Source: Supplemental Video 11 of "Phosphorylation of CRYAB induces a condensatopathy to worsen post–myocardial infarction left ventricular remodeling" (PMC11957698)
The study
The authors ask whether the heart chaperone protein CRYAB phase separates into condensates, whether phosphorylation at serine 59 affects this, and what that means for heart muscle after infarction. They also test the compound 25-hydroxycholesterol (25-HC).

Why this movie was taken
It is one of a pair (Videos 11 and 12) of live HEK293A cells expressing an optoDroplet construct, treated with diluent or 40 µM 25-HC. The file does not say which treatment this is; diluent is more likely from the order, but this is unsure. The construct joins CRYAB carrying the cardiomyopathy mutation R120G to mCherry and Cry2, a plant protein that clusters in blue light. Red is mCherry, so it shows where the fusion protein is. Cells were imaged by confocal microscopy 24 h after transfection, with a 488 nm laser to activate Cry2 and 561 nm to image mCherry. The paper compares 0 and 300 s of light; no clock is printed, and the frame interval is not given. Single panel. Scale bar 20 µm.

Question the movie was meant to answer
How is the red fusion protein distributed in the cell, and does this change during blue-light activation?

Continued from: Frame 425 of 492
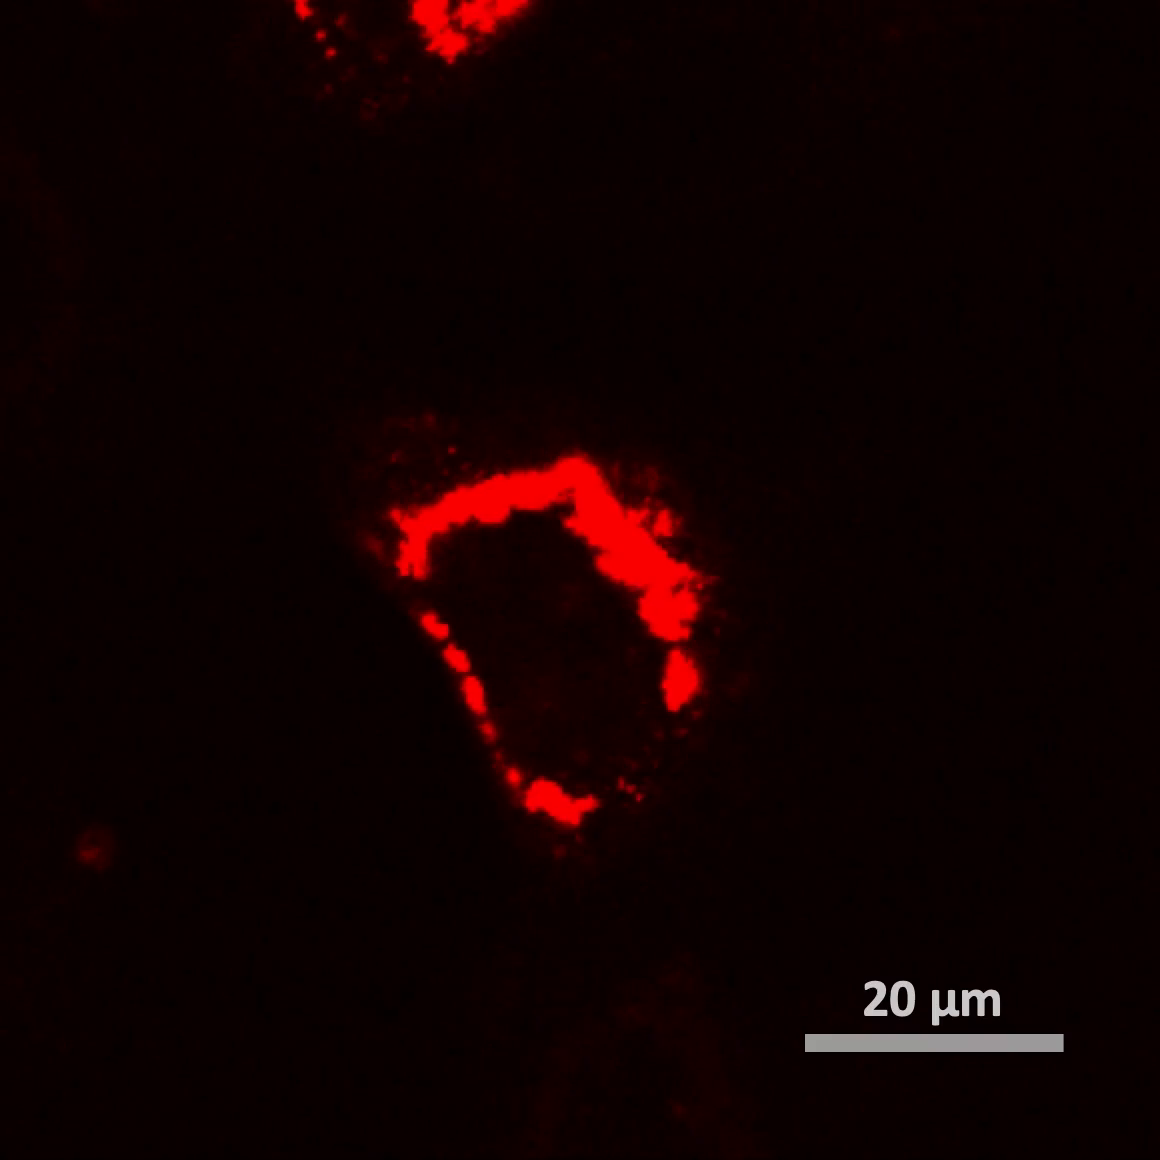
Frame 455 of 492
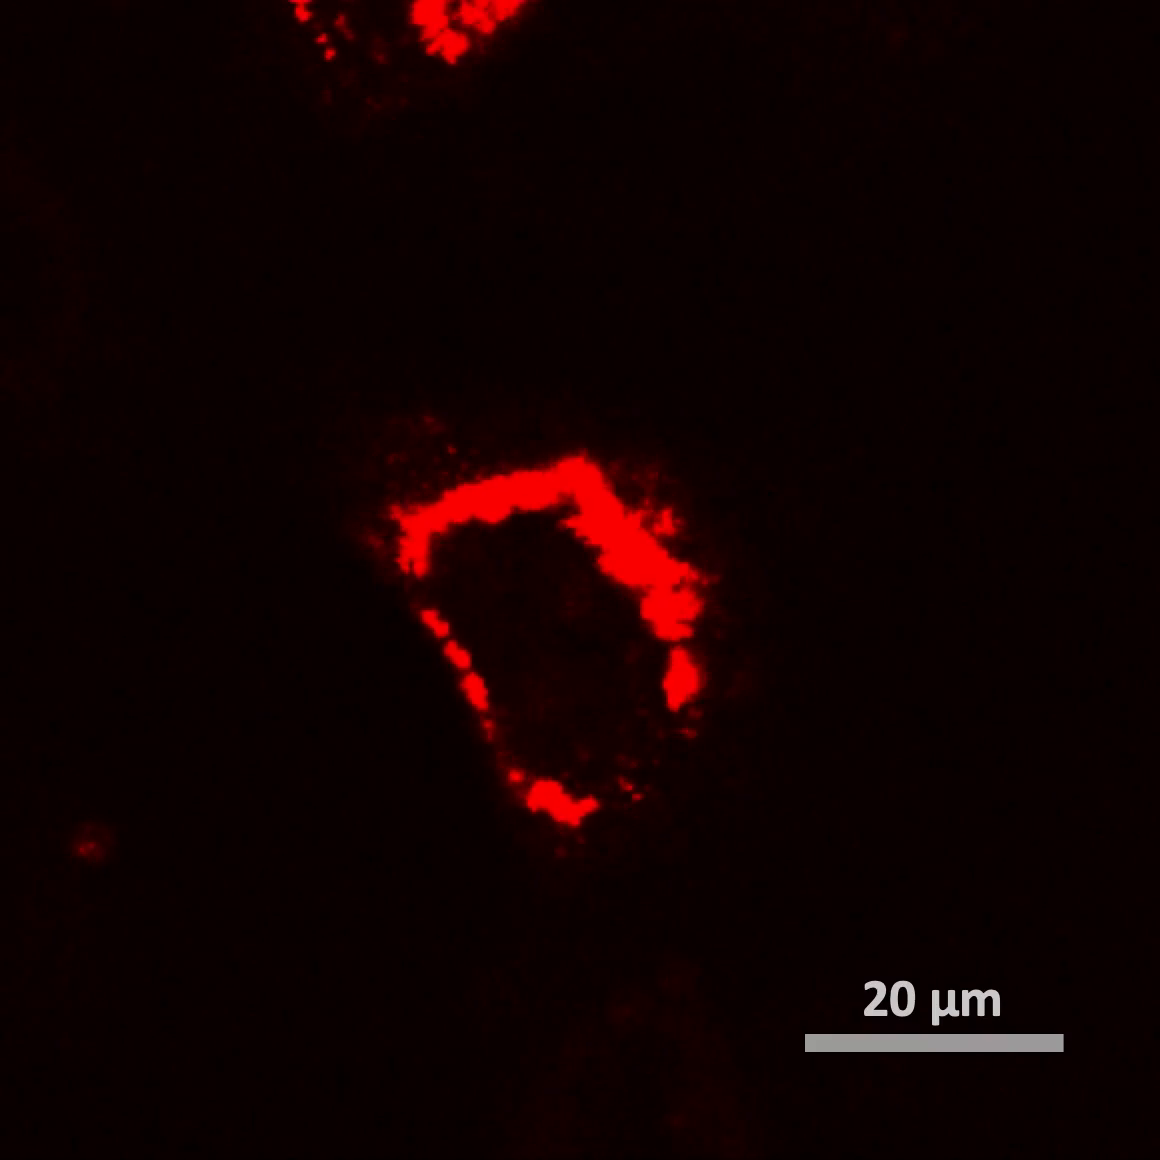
The R120G fusion stays in its perinuclear assemblies as the movie nears its end, and Cry2 activation still produces no general population of new condensates. The weak bead in the row, which had partly recovered, dims again, and the bead beside the end mass shrinks slightly, while the upper clumps slide another 0.3 µm along the cell margin. This reversal suggests the bead's recovery was not sustained recruitment of fusion protein. A small focus change remains likely.

One faint mCherry speck becomes clearer again just below the small mass on the thick side of the ring. It was about as bright earlier and then dimmed, so an existing fragment moving through focus fits better than a new light-driven cluster, particularly as faint specks in the neighbouring cell also change. The thick masses keep their corners and fringe, and the upper clumps remain separate, consistent with solid-like or tethered aggregates. The isolated body shifts about 0.6 µm, independently of the ring.

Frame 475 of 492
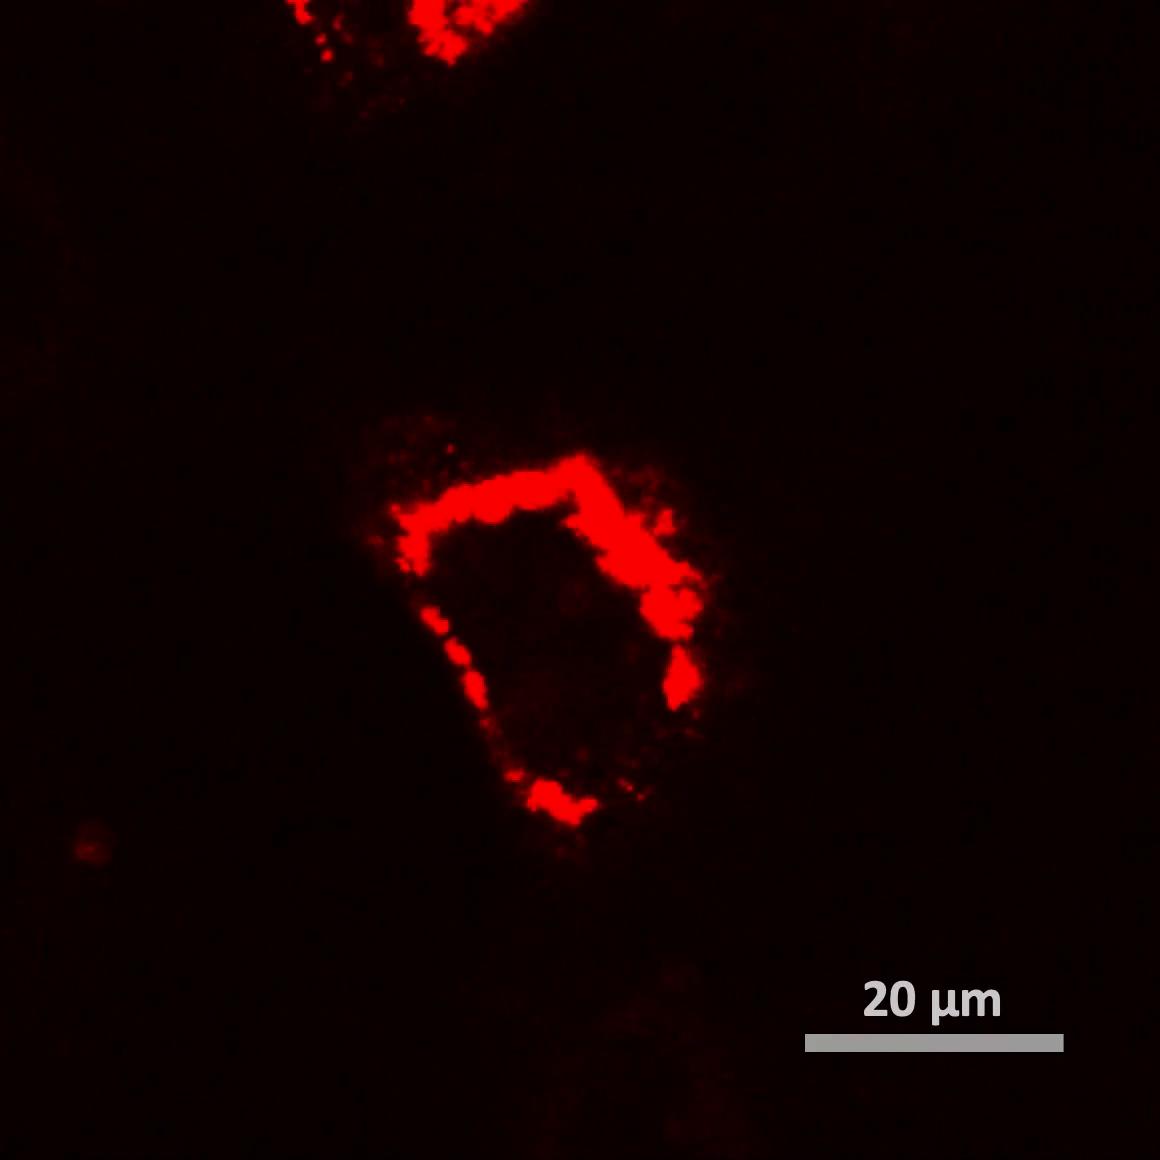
The R120G fusion stays in its perinuclear assemblies, and Cry2 activation still draws out no new population of condensates as the movie closes. The faint speck that had become clearer below the small mass on the thick side weakens again instead of growing, as a fragment passing through focus would.

The weakest pieces continue to lose mCherry signal. The dim bead in the row shrinks towards a trace, the bead beside the end mass thins and the upper clumps slim slightly, while the main clumps move no more than about 0.2 µm and nothing merges. A small focus shift or tilt would explain this better than bleaching or dissolution, because the dim diffuse fusion in the cell holds its level and the thick masses keep their corners and fringe, although saturation could hide a modest loss there. Pieces lying so close together without fusing still look like solid-like or tethered aggregates.

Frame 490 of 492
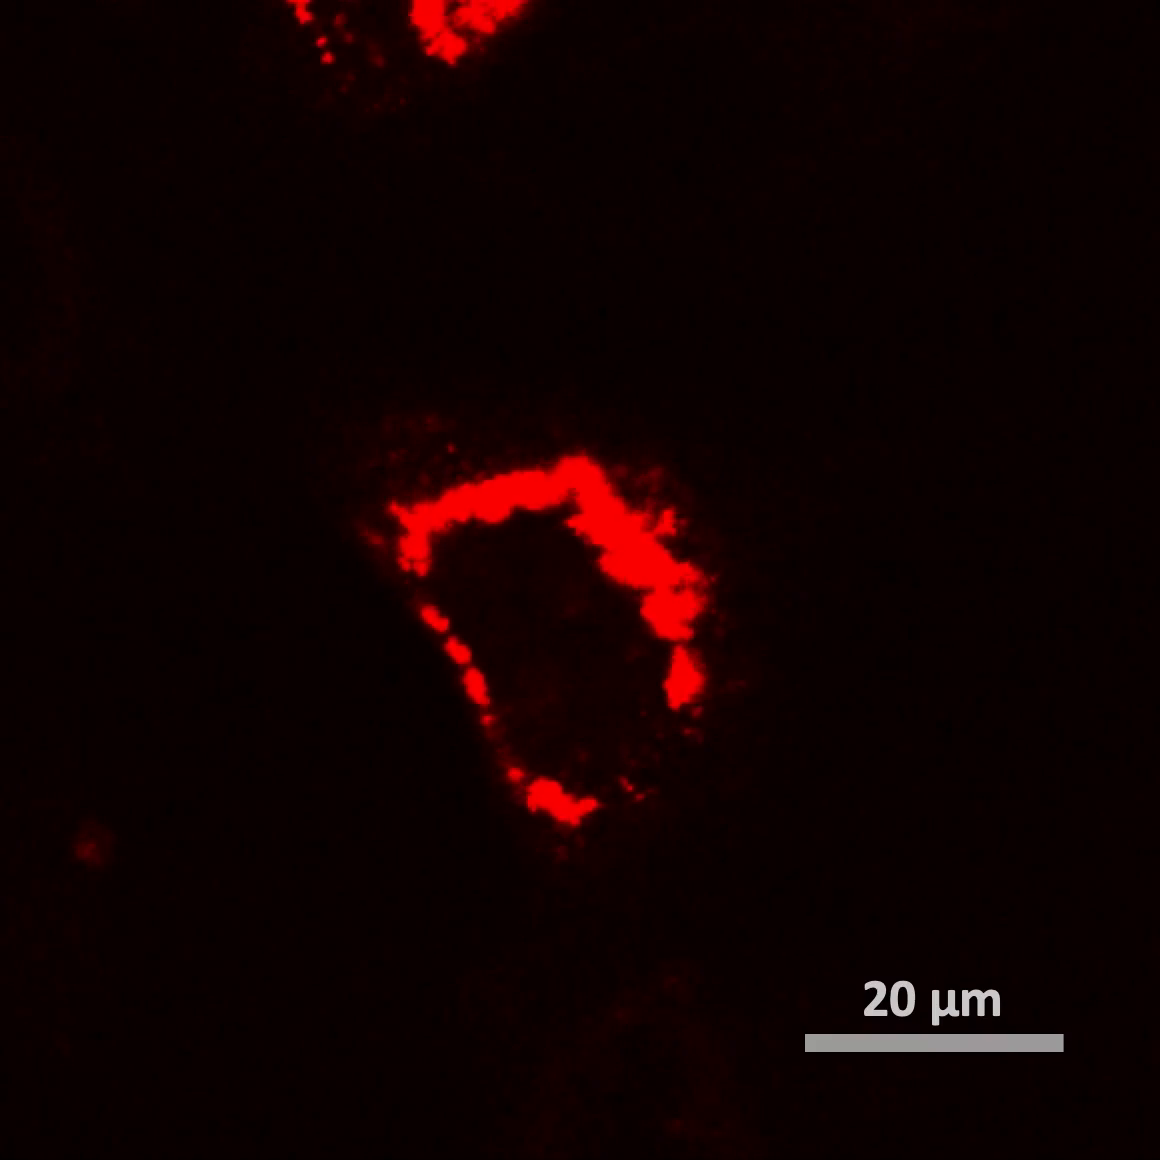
The R120G fusion ends the movie in the same assemblies it started in, with no new population of mCherry condensates in the cytoplasm or presumed nucleus. The thick masses keep their corners and fringe, the small clumps stay separate, and nothing moves more than about 0.2 µm. The dim bead in the row, which had shrunk towards a trace, is slightly more distinct again while the clumps above it slim a little. Opposite changes in neighbouring pieces fit a small focus shift better than dissolution or recruitment.

Across the movie, the retracting cell edge displaced the small clumps by 5–6 µm without making them coalesce, and the thick masses kept ragged outlines that a liquid should have rounded. The mutant therefore probably sits in solid-like or tethered aggregates, and the dim diffuse fusion shows no loss that would mark recruitment by Cry2. Saturation could still hide recruitment or exchange within the masses, activation is not independently confirmed, and this cell alone cannot show whether 25-HC has any effect.

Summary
CRYAB is a small heat shock chaperone that normally forms dynamic oligomers. The R120G mutation destabilises it; in other work, R120G alone aggregates near the nucleus of HEK293 cells and is mostly insoluble (PMC3057972). Here the Cry2 tag should add light-driven self-association to the mutant's own tendency to cluster.

The cell already holds most of its visible fusion protein in ragged masses at frame 1, and these persist to frame 490. The main change is mechanical. The dim diffuse fusion marks the cell margin, and on one side this edge retracts, carrying a row of small clumps just inside it. The retraction is slow at first, speeds up abruptly at about frame 94 and slows again by about frame 164. It then creeps on almost to the end, while the clumps slide along the margin and the tip of the thick mass ahead of them draws back about 4 µm. The clumps end 5–6 µm from where they began; the thickest mass moves about 0.6 µm. During the fast phase the small clumps gain roughly a third in signal, then level off, probably because they are packed together or brought into focus. Weak clumps dim and partly recover after frame 377, probably through focus changes; the steady diffuse signal argues against substantial bleaching. If the movie spans 300 s, the fastest retraction falls at about 55–70 s.

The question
The fusion lies mainly in thick masses and smaller clumps around the presumed nucleus, with a very dim diffuse and granular remainder. This hardly changes during presumed blue-light activation: frames 1, 115, 257, 377 and 490 show the same assemblies, displaced but not replaced or joined by a clear new population. The count of faint puncta around the masses does not rise steadily, and the diffuse signal inside and around the ring is not depleted. One speck and a dim patch outside the thick mass roughly double or brighten modestly by the end. A weak Cry2 response, a focus change or crowding as the cell changes shape could explain that.

The paired movie, Video 12, looks different from its first frame: its cells hold diffuse cytoplasmic fusion and small round puncta, whose number also shows no steady rise. That difference was already present when each recording began, and expression, display or treatment could cause it.

The movie answers the question partly. Gross distribution is clear, but saturation hides recruitment or exchange within the masses, activation is not independently confirmed, and there is one main cell. The treatment is uncertain, so the movie cannot show an effect of 25-HC.

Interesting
1. The mCherry-poor region narrows across its middle from about 18 to 13.5 µm, two-thirds of it by frame 164, as the cell edge beside it retracts about 5–6 µm. The retraction is clear; its cause is not. Loss of an adhesion, contraction along the edge or light stress are all possible, and ordinary motility would do. Adhesion, nuclear and membrane markers, with a no-488 nm control, would separate these.

2. The row stretches unevenly: the gap between its largest clump and the end mass grows from about 5.5 to 7 µm, and its two leading clumps move about 1 µm apart, with a thin beaded trail near the end mass. Clumps may be tethered to a filament network that stretches with the edge; in vitro, R120G binds vimentin more strongly than normal CRYAB does (PMC3638400). I am confident of the stretching and unsure of the tether. Filament co-imaging and drug disruption would test it. The clumps move in parallel and are rarely pressed together, so their failure to fuse is weak evidence for solidity; FRAP would be a direct test.

3. The isolated body alternates between a bright spot and a dim, rounded outline until about frame 293, stays dim afterwards, and moves independently of the ring. It could be a vesicle or cell fragment carrying aggregate out of a cell. I have low confidence in this, since debris fits too. Z-stacks with membrane and lysosome dyes would help.

